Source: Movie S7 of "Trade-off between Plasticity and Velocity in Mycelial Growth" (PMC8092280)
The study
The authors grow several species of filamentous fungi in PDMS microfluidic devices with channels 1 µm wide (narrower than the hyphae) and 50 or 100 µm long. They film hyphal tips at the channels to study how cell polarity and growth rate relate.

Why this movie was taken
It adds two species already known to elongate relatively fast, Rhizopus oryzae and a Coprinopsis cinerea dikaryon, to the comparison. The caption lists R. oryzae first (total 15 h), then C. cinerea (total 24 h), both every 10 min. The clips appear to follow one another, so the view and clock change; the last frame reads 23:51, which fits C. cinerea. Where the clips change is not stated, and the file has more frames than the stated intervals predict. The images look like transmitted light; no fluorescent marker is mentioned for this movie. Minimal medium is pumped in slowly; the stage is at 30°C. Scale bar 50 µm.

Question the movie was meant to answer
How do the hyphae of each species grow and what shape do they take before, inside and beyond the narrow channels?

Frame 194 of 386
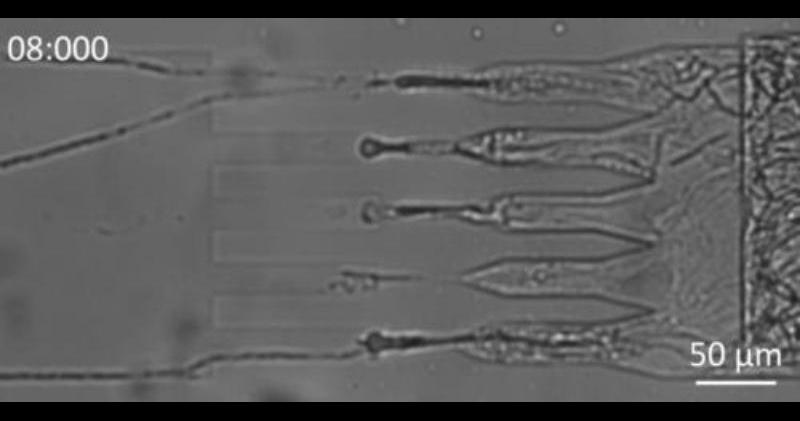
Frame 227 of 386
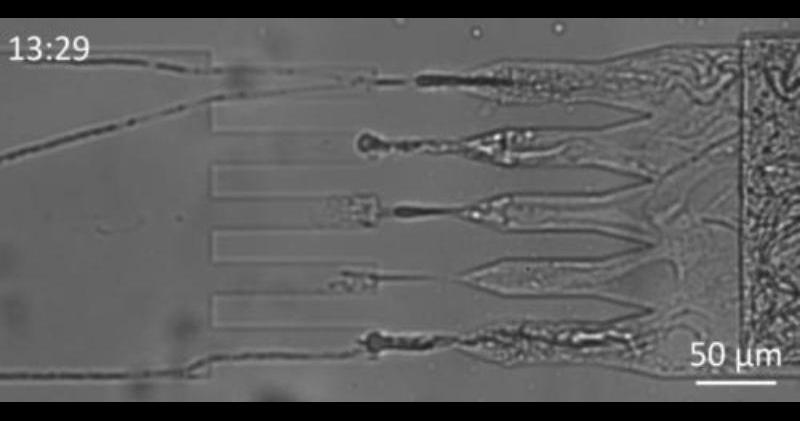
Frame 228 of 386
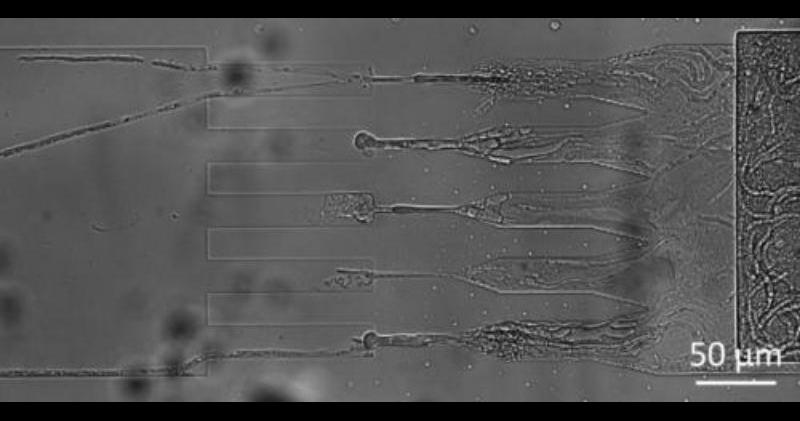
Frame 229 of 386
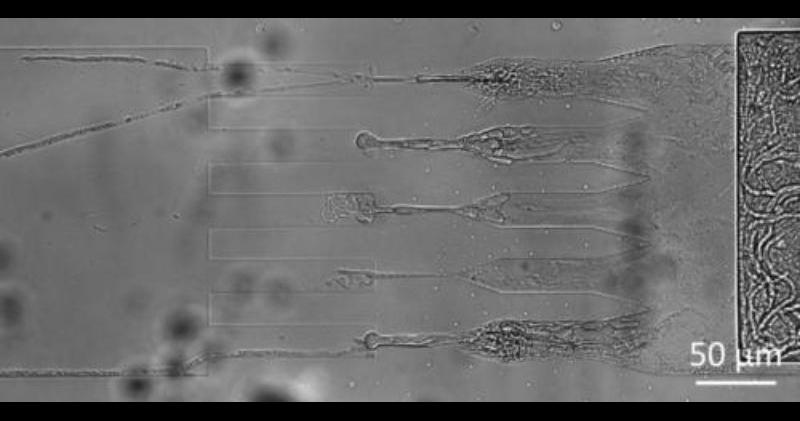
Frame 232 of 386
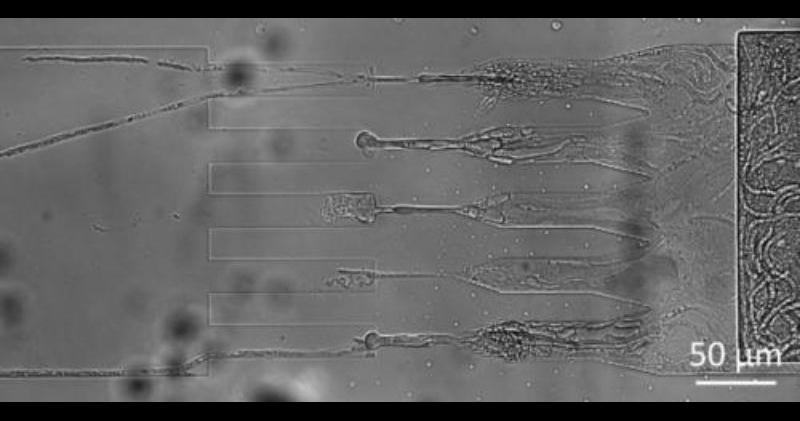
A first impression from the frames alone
A strand threaded through the top channel is drawn bodily back toward the colony. Frames: the blunt outer end of the channel contents and the far-side filament move together toward the colony. The shift is about 8 µm by 08:00, another 14 µm by 13:29 at about 2.5 µm per hour, and several µm more in the clockless frames, while the neighbouring swellings stay put. Matched motion on both sides of the exit argues against cytoplasm retracting inside a fixed wall. Tip growth is not known to pull old hypha backwards. Inference: the mycelium behind shortens (turgor loss, wall shrinkage) or is pushed and tugged as the funnel packs, so a mycelium may pull on anchored hyphae over hours.

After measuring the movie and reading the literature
Packed mould drags a threaded old thread backward
In one of two Rhizopus channels that already had an old hypha threaded through, the old hypha slid back toward the colony at about 2.5 µm per hour and a bowed part of it was pulled straighter, while the crowded hyphae in the funnel moved the same way; why the crowd moves was not tested.

The cause of this movement was not tested, and it rests on one event: of two Rhizopus oryzae channels with an old hypha already threaded through, one slid. What is seen is firm. A hypha is normally fixed behind its advancing tip; here an old one slides back toward the colony.

Three marks were followed after removing stage jitter: a gap in the far filament, a fork just beyond the exit, and the blunt end of the plug in the channel. From frame 188 to 227 they move 13.1, 12.6 and 13.8 µm, at 2.3-2.7 µm/h late on, with correlated steps. The device wall, channel 5's swelling and its far strand move 0.6 µm or less; the channel 2 swelling moves 1.1 µm the other way. The second far filament, bowed until frame 177, straightens; its excess length falls from 1.9 to 0.7 µm. A straightening thread is being pulled, and its wall moves sideways, so this is not cytoplasm withdrawing inside a fixed wall.

The first reader saw a property of one strand. The funnel contents move too: channels 1 and 5 at about 2.5 µm/h in the same frames, channel 4 earlier, channel 2 weakly, channel 3 hardly at all. Channel 1's plug and funnel were sliding before the outer strand moved. The strand was probably caught by a moving mass; it had no swelling to hold it, unlike channel 5.

Why the mass moves is inferred. Growth against blocked channels, pushing the mass back, fits channel 5, where flow starts at a fixed swelling and drops at the mouth, and channel 4, where contents advanced as the funnel moved back. Several results go against it. Channel 3's contents advanced with a still funnel. Late channel 1 speed does not fall before the chamber, whose top also creeps, and the plug lengthens by 3 µm; both also fit a pull from the chamber. Shortening of hyphae near the mouth is not excluded. I give growth reaction 0.5.

Packed C. cinerea and C. orbiculare funnels were static, and no sliding strand was found in the four other movies opened, two of them measured. So nothing is claimed beyond this R. oryzae clip.

The parts of the paper read do not mention it, and Fig. 3C appears to crop out this channel. Candida growing into PDMS pushes its mother cell backward, so the principle is known; towing of a threaded hypha by a packed mass was not found in the searches made.

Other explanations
1. Pull from the chamber (hyphae there rearranged or shifted): for, the late ch1 profile, plug lengthening and chamber-top motion; against, in frames 178-194 the strand already moves while the mouth and chamber are at about 0. 0.25.
2. Mycelium behind shortens (turgor loss or wall shrinkage), the first reader's main idea: the funnel shows no shortening from channel to mid-funnel; but falling speed at the mouth (ch5; ch1 before frame 195) is equally what shortening there would give, and hyphal length was not measured. 0.2, possibly as a contributor.
3. Medium flow or backflow: stated flow is inlet to outlet, against the motion; the ch5 far strand stays put. Local flow was not measured. 0.03.
4. Cytoplasm retracting in a fixed wall: excluded for the far filament, whose outline shifts sideways by 4-6 µm. 0.01.
5. Drift, focus or splice: controls at 0; the splice at 228 is not used for the main numbers. 0.01.

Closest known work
Nearest: PMC7488538 (passages opened): C. albicans filaments entering PDMS push the mother cell back against the chamber wall and buckle. Same: growth against resistance moves old cell material backward. Left as new: a packed mass moving back for hours and a separate, already threaded hypha towed through a narrow channel with it.
PMC12109565 (passages opened): corner blockages with buckling, and backward cytoplasm movement inside mature walls. Differs: there contents move and the wall stays.
PMC6613077 (passages opened): Spitzenkörper and microtubules at collisions; no sliding in the passages read.
PMC11684722 (passage opened): hyphae pushing in confined channels; no backward motion in the passage read.
PMC7481688, PMC11563782, PMC12345142: listing only, not opened.

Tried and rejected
Tracking boxes for plug and bulbs in a check were misplaced in y, and the drift window in a check was too narrow; those numbers are not used. Tracks of the plug before frame 146 are unreliable because a new dark body replaces the template. Frames 228-241 have no clock, so no rate is given. Flow vectors in channel walls and beyond exits in C. cinerea and C. orbiculare are noise; only packed funnels there were used. Scattered low grid points in ch1 (0.6 at x=380, 1.2 at x=640, frames 195-227) were left in the table but read as matches to fixed edges; this was not checked separately. Shortening of the strand itself: gap and blunt end differ by 0.7 µm of 13 over frames 188-227, so that stretch is nearly rigid. Not done: density measurement of the funnel, tip counts, hyphal lengths in the chamber.

